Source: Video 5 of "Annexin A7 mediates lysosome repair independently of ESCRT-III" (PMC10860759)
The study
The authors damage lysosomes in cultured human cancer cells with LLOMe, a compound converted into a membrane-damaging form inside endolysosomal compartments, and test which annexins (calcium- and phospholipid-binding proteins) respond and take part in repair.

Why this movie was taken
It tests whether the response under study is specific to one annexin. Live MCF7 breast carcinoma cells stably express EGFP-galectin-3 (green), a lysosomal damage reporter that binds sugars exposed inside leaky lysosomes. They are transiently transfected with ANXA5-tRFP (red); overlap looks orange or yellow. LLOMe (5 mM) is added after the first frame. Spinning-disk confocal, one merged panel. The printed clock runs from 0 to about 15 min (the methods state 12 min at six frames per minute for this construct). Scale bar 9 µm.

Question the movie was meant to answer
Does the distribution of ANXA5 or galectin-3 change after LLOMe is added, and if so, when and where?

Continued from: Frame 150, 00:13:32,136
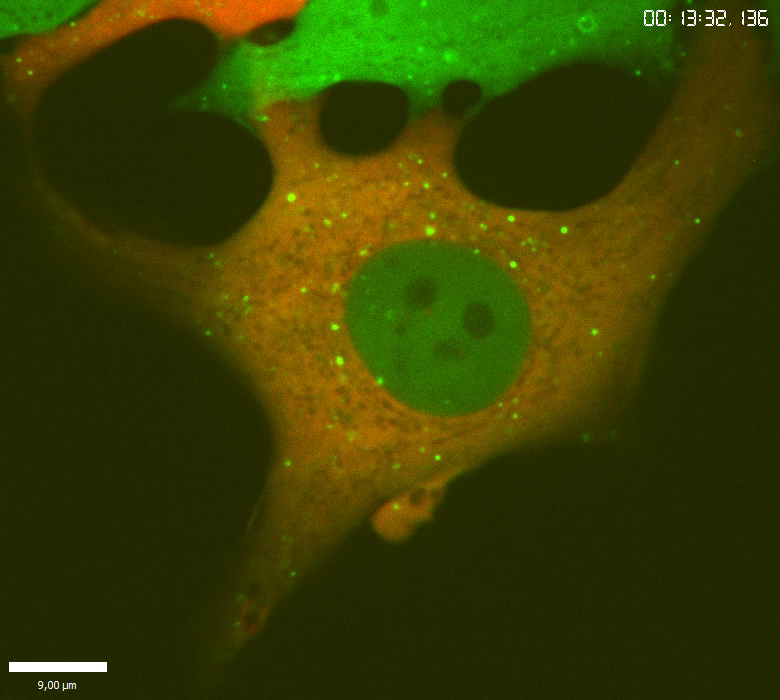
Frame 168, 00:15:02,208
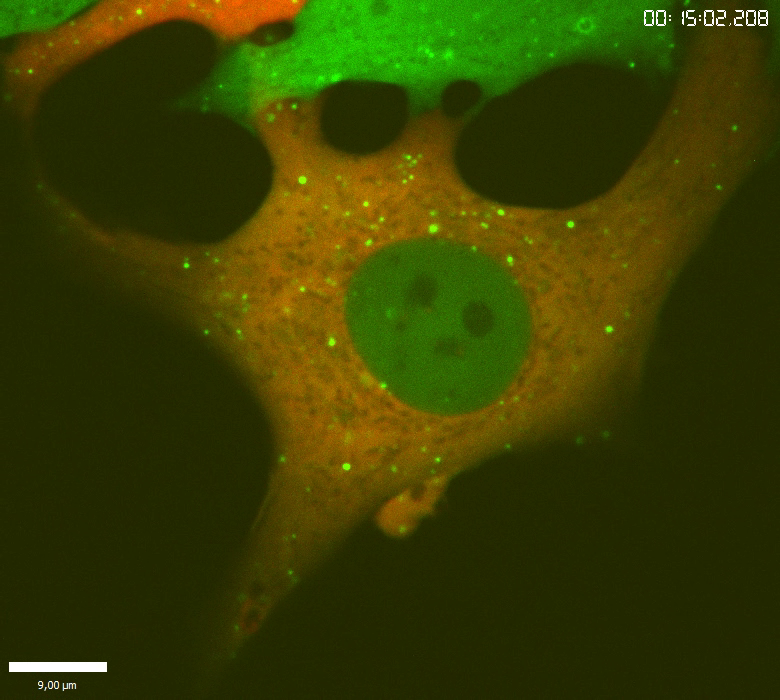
Galectin-3 is still entering damaged lysosomes at fifteen minutes, and those already opened keep moving. Its puncta increase in the far arm, near the junction and in the neighbour, where the ring around the breached vacuole persists at a steady level. Between the nucleus and the nearest gaps, a loose group resolves into several distinct spots. Not every large compartment is opened: the dark vacuole in the ruffle remnant still excludes galectin-3 and has no rim, although puncta lie close to it.

Below the nucleus, a faint spot brightens sharply within 15 seconds, then travels about 5 µm outward in all, slowing as it goes. It may be a breached vesicle filling in transit, or one coming into focus. Two puncta at the nuclear flank, one of them probably the old punctum, touch, separate, approach again and leave one spot by 14:37. That spot is no brighter than one vesicle alone, although the pair was clearly brighter while overlapping, so one has probably left the section rather than fused.

ANXA5-tRFP stays cytosolic to the end, without convincing rings on any punctum or visible depletion of its soluble pool; the slight excess at puncta is under a tenth of the surrounding cytosol and close to what galectin-3 puncta show where ANXA5 is absent. In this cell, LLOMe therefore redistributes galectin-3 from about six minutes onward without detectable ANXA5 recruitment; weak or brief binding and membrane repair itself are not resolved here.

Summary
Galectin-3 cannot reach the sugars inside intact lysosomes, so its puncta report breaches large enough to admit protein. Before LLOMe, both reporters are mainly soluble, apart from one bright galectin-3 punctum, two faint ones at the nuclear rim, and an ANXA5 streak and ring in the narrow process. LLOMe was probably mixed in during the pause between 0:10 and 1:10, so times since addition may be up to a minute shorter than the clock. Until about five minutes there is no general response. This delay fits gradual LLOMe uptake and conversion by cathepsin C. New galectin-3 puncta probably begin between 5 and 6.5 min, increase by 8 min, and are widespread by 10 min across the cell and its neighbours. They appear one by one and are still increasing at 15 min. Some brighten in place within half a minute to a minute, as expected from filling; others travel micrometres, so not every new spot is a fresh breach. ANXA5-tRFP stays cytosolic throughout, forming no new coat on puncta or plasma membrane. Both soluble pools dim gradually, probably by bleaching, but remain in the cells, so no gross plasma membrane rupture is visible.

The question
Galectin-3 redistributes; ANXA5 does not detectably. Galectin-3 is diffuse at 0:00 and still largely so at 4:47, forms puncta from about 6 min, and is in many cytoplasmic compartments at 10:02 and 15:02. At 15:02 ANXA5 signal at puncta exceeds the surrounding cytosol by under a tenth, close to what galectin-3 puncta show in cells without ANXA5; yellowish spots therefore reflect galectin-3 over cytosolic ANXA5. In the study's companion ANXA7 movie, the same comparison gives an excess of nearly half, with most puncta plainly positive. An adjacent ANXA5-rich cell also gains galectin-3 puncta without obvious rings. The only ANXA5 ring, in the narrow process, predates treatment and fades.

The movie answers clearly for galectin-3, and fairly clearly against strong or lasting ANXA5 recruitment. Weak or brief binding could hide in the soluble pool. Specificity rests on comparison with the ANXA7 movie, and repair is not measured.

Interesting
In the neighbour, a vacuole about 1 µm across excludes galectin-3 until about 7:50; its interior then brightens, and from about 8:30 a galectin-3 rim forms and strengthens until about 13:30. This looks like the breach of one compartment that existed before LLOMe, seen directly and without visible swelling. The dark vacuole in the ruffle remnant gains no rim, so large compartments differ, perhaps because LLOMe needs cathepsin C. The change is clear; compartment identity is not. LAMP1 co-labelling and a preloaded fluid tracer would test it.

Galectin-3-positive compartments remain mobile: one runs about 8.5 µm in ten seconds, roughly 0.9 µm/s, then reverses. Breached lysosomes probably keep their motors. A pair at the nuclear flank becomes one spot no brighter than a single vesicle, so one probably left the section; fusion is not supported. Faster volumetric imaging with LAMP1, with and without nocodazole, would help.

The ruffled edge shrinks between 0:00 and 4:47 and is a rounded remnant by 15:02. LLOMe or calcium signals might suppress ruffling, or this may be ordinary turnover. The retraction is clear; its cause is uncertain. Vehicle controls with an actin reporter would test it.

